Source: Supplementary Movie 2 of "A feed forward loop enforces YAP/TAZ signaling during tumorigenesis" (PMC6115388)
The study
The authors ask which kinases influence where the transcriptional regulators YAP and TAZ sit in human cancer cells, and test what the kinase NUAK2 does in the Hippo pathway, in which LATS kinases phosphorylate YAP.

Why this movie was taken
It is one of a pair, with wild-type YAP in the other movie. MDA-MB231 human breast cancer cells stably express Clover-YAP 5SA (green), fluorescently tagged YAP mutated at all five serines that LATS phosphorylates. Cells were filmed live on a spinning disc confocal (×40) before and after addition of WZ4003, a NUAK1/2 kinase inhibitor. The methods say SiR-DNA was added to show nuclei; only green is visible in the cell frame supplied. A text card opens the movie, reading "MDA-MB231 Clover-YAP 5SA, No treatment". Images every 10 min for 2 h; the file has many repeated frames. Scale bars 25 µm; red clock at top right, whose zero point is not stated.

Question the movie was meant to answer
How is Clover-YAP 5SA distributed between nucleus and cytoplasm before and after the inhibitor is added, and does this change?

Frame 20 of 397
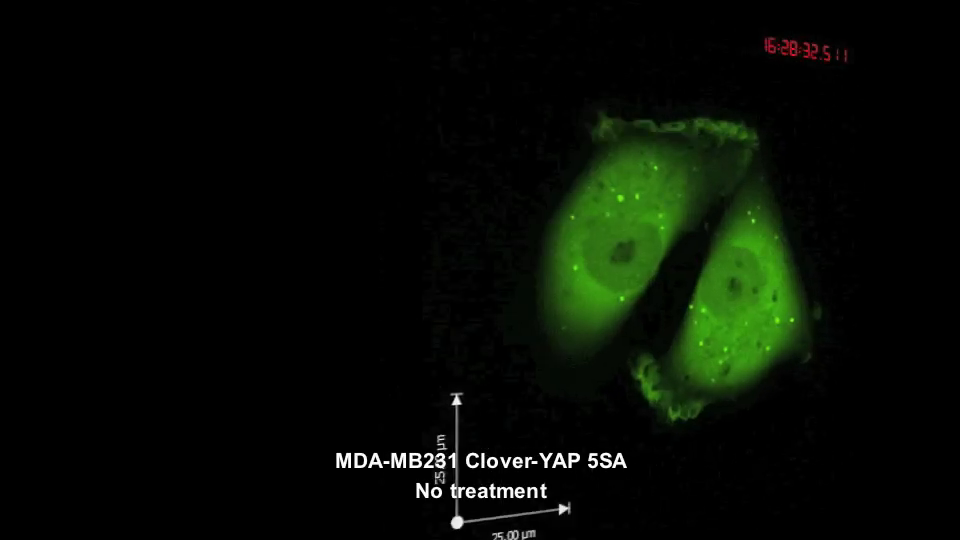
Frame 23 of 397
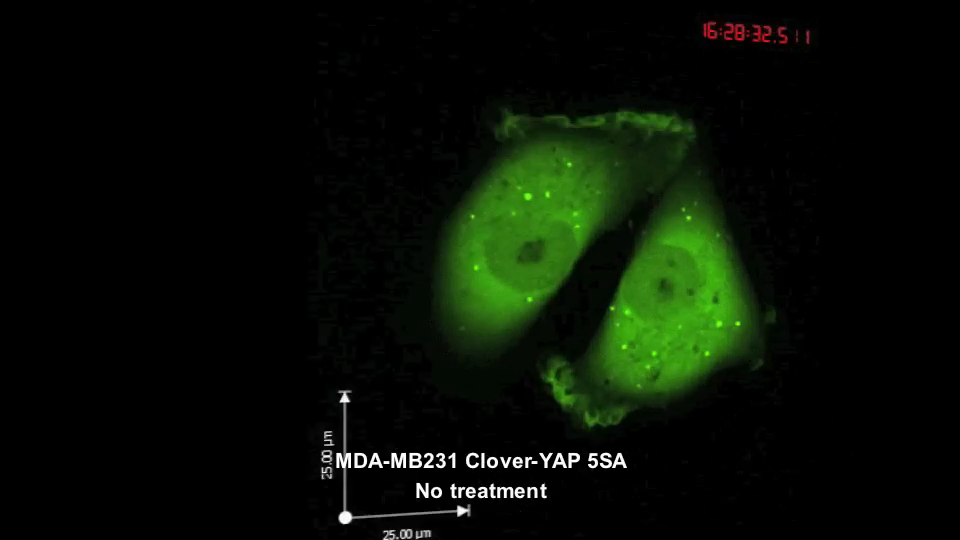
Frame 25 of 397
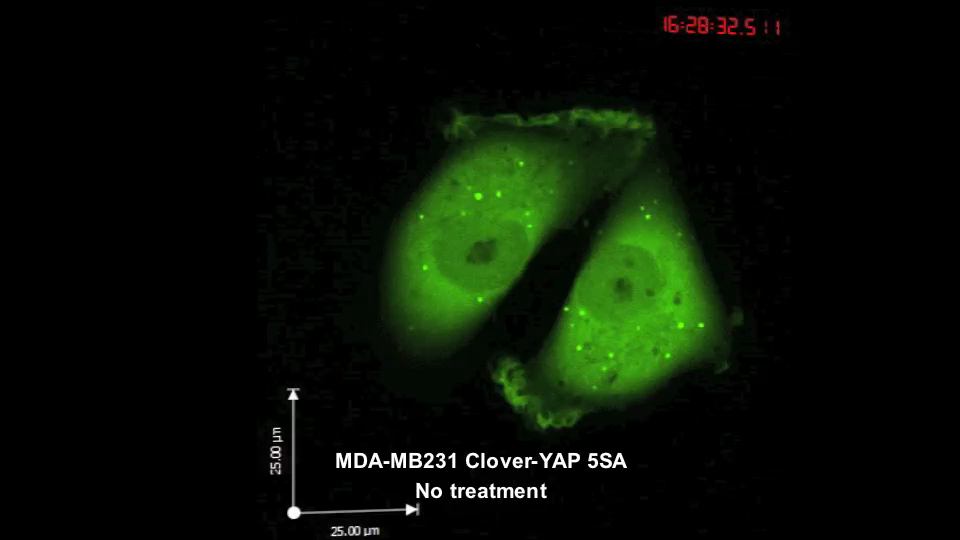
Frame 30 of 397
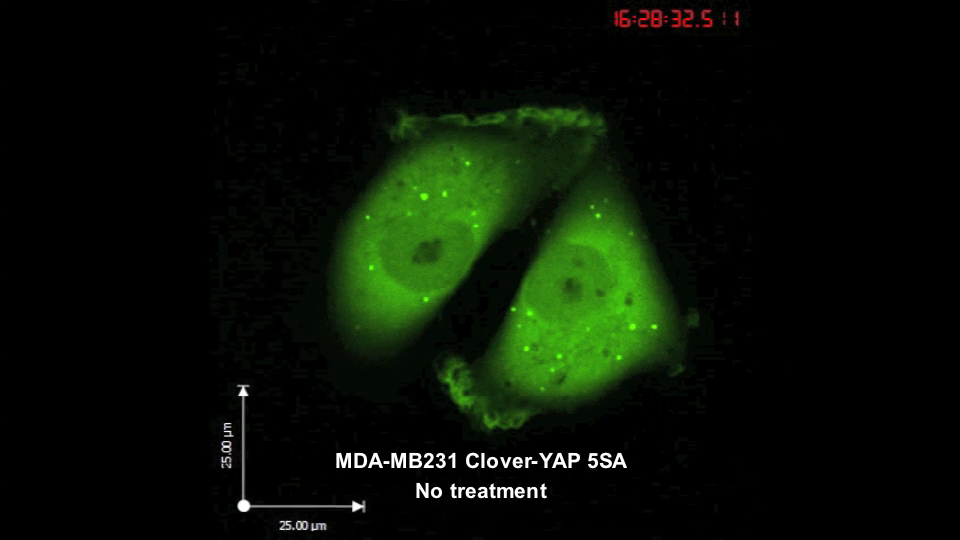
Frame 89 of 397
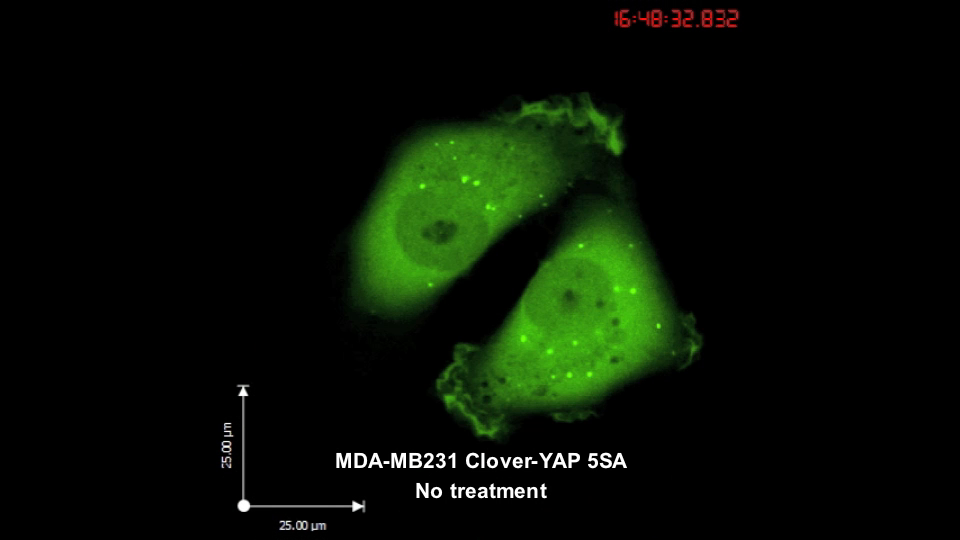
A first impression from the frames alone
LATS-resistant YAP 5SA is lower in the nucleus than in the cytoplasm. A mutant expected to accumulate in nuclei sits at about 0.8 of the adjacent cytoplasm in both untreated cells and at 0.8–0.9 in the treated broader cell. The notes put untreated wild-type YAP at a similar level, so removing the LATS sites changes the resting position little in this line. This implies LATS-independent control of the set point: export, angiomotin or other cytoplasmic partners, limited TEAD sites, saturation by overexpression, or an effect of the tag. The drug experiment therefore separates a change in localisation from the resting set point, which 5SA does not raise.

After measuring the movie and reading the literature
Movie's nucleus-poor YAP 5SA cells contradict the paper's figure
In 3 of 3 readable cells in this movie a YAP mutant that should gather in the nucleus is a little dimmer there than in the neighbouring cytoplasm, but the paper's own counts and stills show the mutant mostly nuclear, so these cells look like exceptions and do not show that the mutation has no effect.

The tests that would show a LATS-independent set point (nuclear masks, expression per cell, blocking export, angiomotin or TEAD) cannot be run on these files. The one that can be checked, whether 5SA raises the resting position in this line, goes against the first reader.

YAP with its five LATS sites removed (5SA) is expected to collect in the nucleus. In 3 of 3 readable movie cells it does not. The untreated lower cell sits at 0.80-0.94 of adjacent cytoplasm, and a search forced towards bright nuclei finds at most 1.07. The untreated upper cell is at 0.77-0.83 along its sharp lower-left border in 10 of 11 stills, but at 0.89-1.04 on the upper right and 0.85-1.08 overall, so "about 0.8" overstates it. The treated broad cell gives 0.78-0.91 on readable arcs. Two other treated cells are unreadable. Ellipses off the nucleus gave 0.91-1.05. Display gamma is unknown, so sign is safer than size.

In the wild-type movie the same kind of fit gives 0.69-0.86 in two untreated cells and follows a fall to about 0.45 in two drugged ones. Within the movies, 5SA and wild type do rest at similar levels, 5SA slightly higher.

The step to "5SA does not raise the set point" fails. Supplementary Fig. 4a plots three 5SA clones at about 90-100% nuclear and none cytoplasmic, against roughly 28% nuclear and 22% cytoplasmic for wild type (by eye). Live stills show four of four 5SA cells with bright nuclei, with and without drug. LATS1/2 knockdown makes endogenous YAP/TAZ almost wholly nuclear. Ege and colleagues found 5SA nuclear in fibroblasts, with slower export.

Why the movie differs is not settled. Most likely these are unrepresentative cells, from an unnamed clone or with high expression (inference; Methods). Endogenous YAP/TAZ is about 80-85% nuclear, Clover-YAP WT far less, which hints that overexpression or the tag lowers the ratio. A mix-up of clips is possible for the untreated half; the one readable treated cell does not lose nuclear signal, unlike wild type. A low set point confined to some cells is not excluded.

What stands is a discrepancy: the text says 5SA "remained nuclear" and cites this movie, in which the protein is not nuclear-enriched. Drug resistance is not refuted, but it rests here on one cell, and before and after are different fields. Low interest as biology; useful as a caution about reading a set point from three cells.

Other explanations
1. Wrong clip, label or construct loss: about 0.2. For: untreated 5SA-labelled cells resemble untreated WT (0.80-0.94 v 0.69-0.86) and contradict Supplementary Fig. 4. Against: the 1 readable treated 5SA cell does not lose nuclear signal (0.78 to 0.91) while 2 of 2 WT cells do. The untreated clip cannot be tested.
2. 5SA does not raise the set point in this line, LATS-independent control (first reader): about 0.03. Against: Supplementary Fig. 4a,b, and siLATS1/2 makes endogenous YAP/TAZ about 100% N>C (Fig. 2d). For: only the 3 movie cells.
3. A real LATS-independent low set point confined to some cells or high expressors: about 0.12. Not excluded, untested; it overlaps with the best reading, of which it would be one cause.
4. Optics, such as out-of-focus cytoplasm: about 0.05. Blur pulls N/C towards 1 and could hide its size, but is unlikely to make a sharp dark disc. Cell A's weak upper-right step shows how much position matters. Thickness may inflate N>C in the fixed images.
5. Tag cleavage: unlikely; free Clover is expected near or above 1 in the nucleus (established knowledge).

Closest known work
Nearest opened outside the source: PMC6035388, Ege et al. 2018 (passages): EYFP-YAP1 5SA in normal and cancer-associated fibroblasts is nuclear; export in normal fibroblasts 0.046 (WT) v 0.012 per s (5SA); 5SA stays nuclear under latrunculin B or dasatinib. Same five sites, live fluorescent fusion; other cell type, opposite position.
Source PMC6115388 (opened, checks, figures): same cells, construct and drug; opposite position for 5SA.
PMC7486942 (passages): endogenous YAP-eGFP in MDA-MB-231, import and export changed from MCF10A; no 5SA in the passages read.
Abstract only: PMC3741640, angiomotin can compensate for LATS1/2 loss in mouse embryos; PMC6251892, TAZ NLS and NES.
Left as new: only that 3 cells in this movie lack the nuclear excess the paper reports. Searches covered titles and abstracts only; none of the hits reported N<C 5SA in MDA-MB-231.

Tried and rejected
First automatic border fit caught the cell edge in cell A; some WT contours are also imperfect. A was redone with hand-set ellipses and arc profiles; frame 145 there was misplaced and went the other way. The outward-rise fit is biased towards N<C, so undirected and opposite fits and nulls were run; one null gave 0.91. Gamma and offset changed size more than sign. Brightness v N/C not attempted: too few cells, unknown scaling. Supplementary Fig. 4b judged by eye, since scripts cannot reach its pixels.

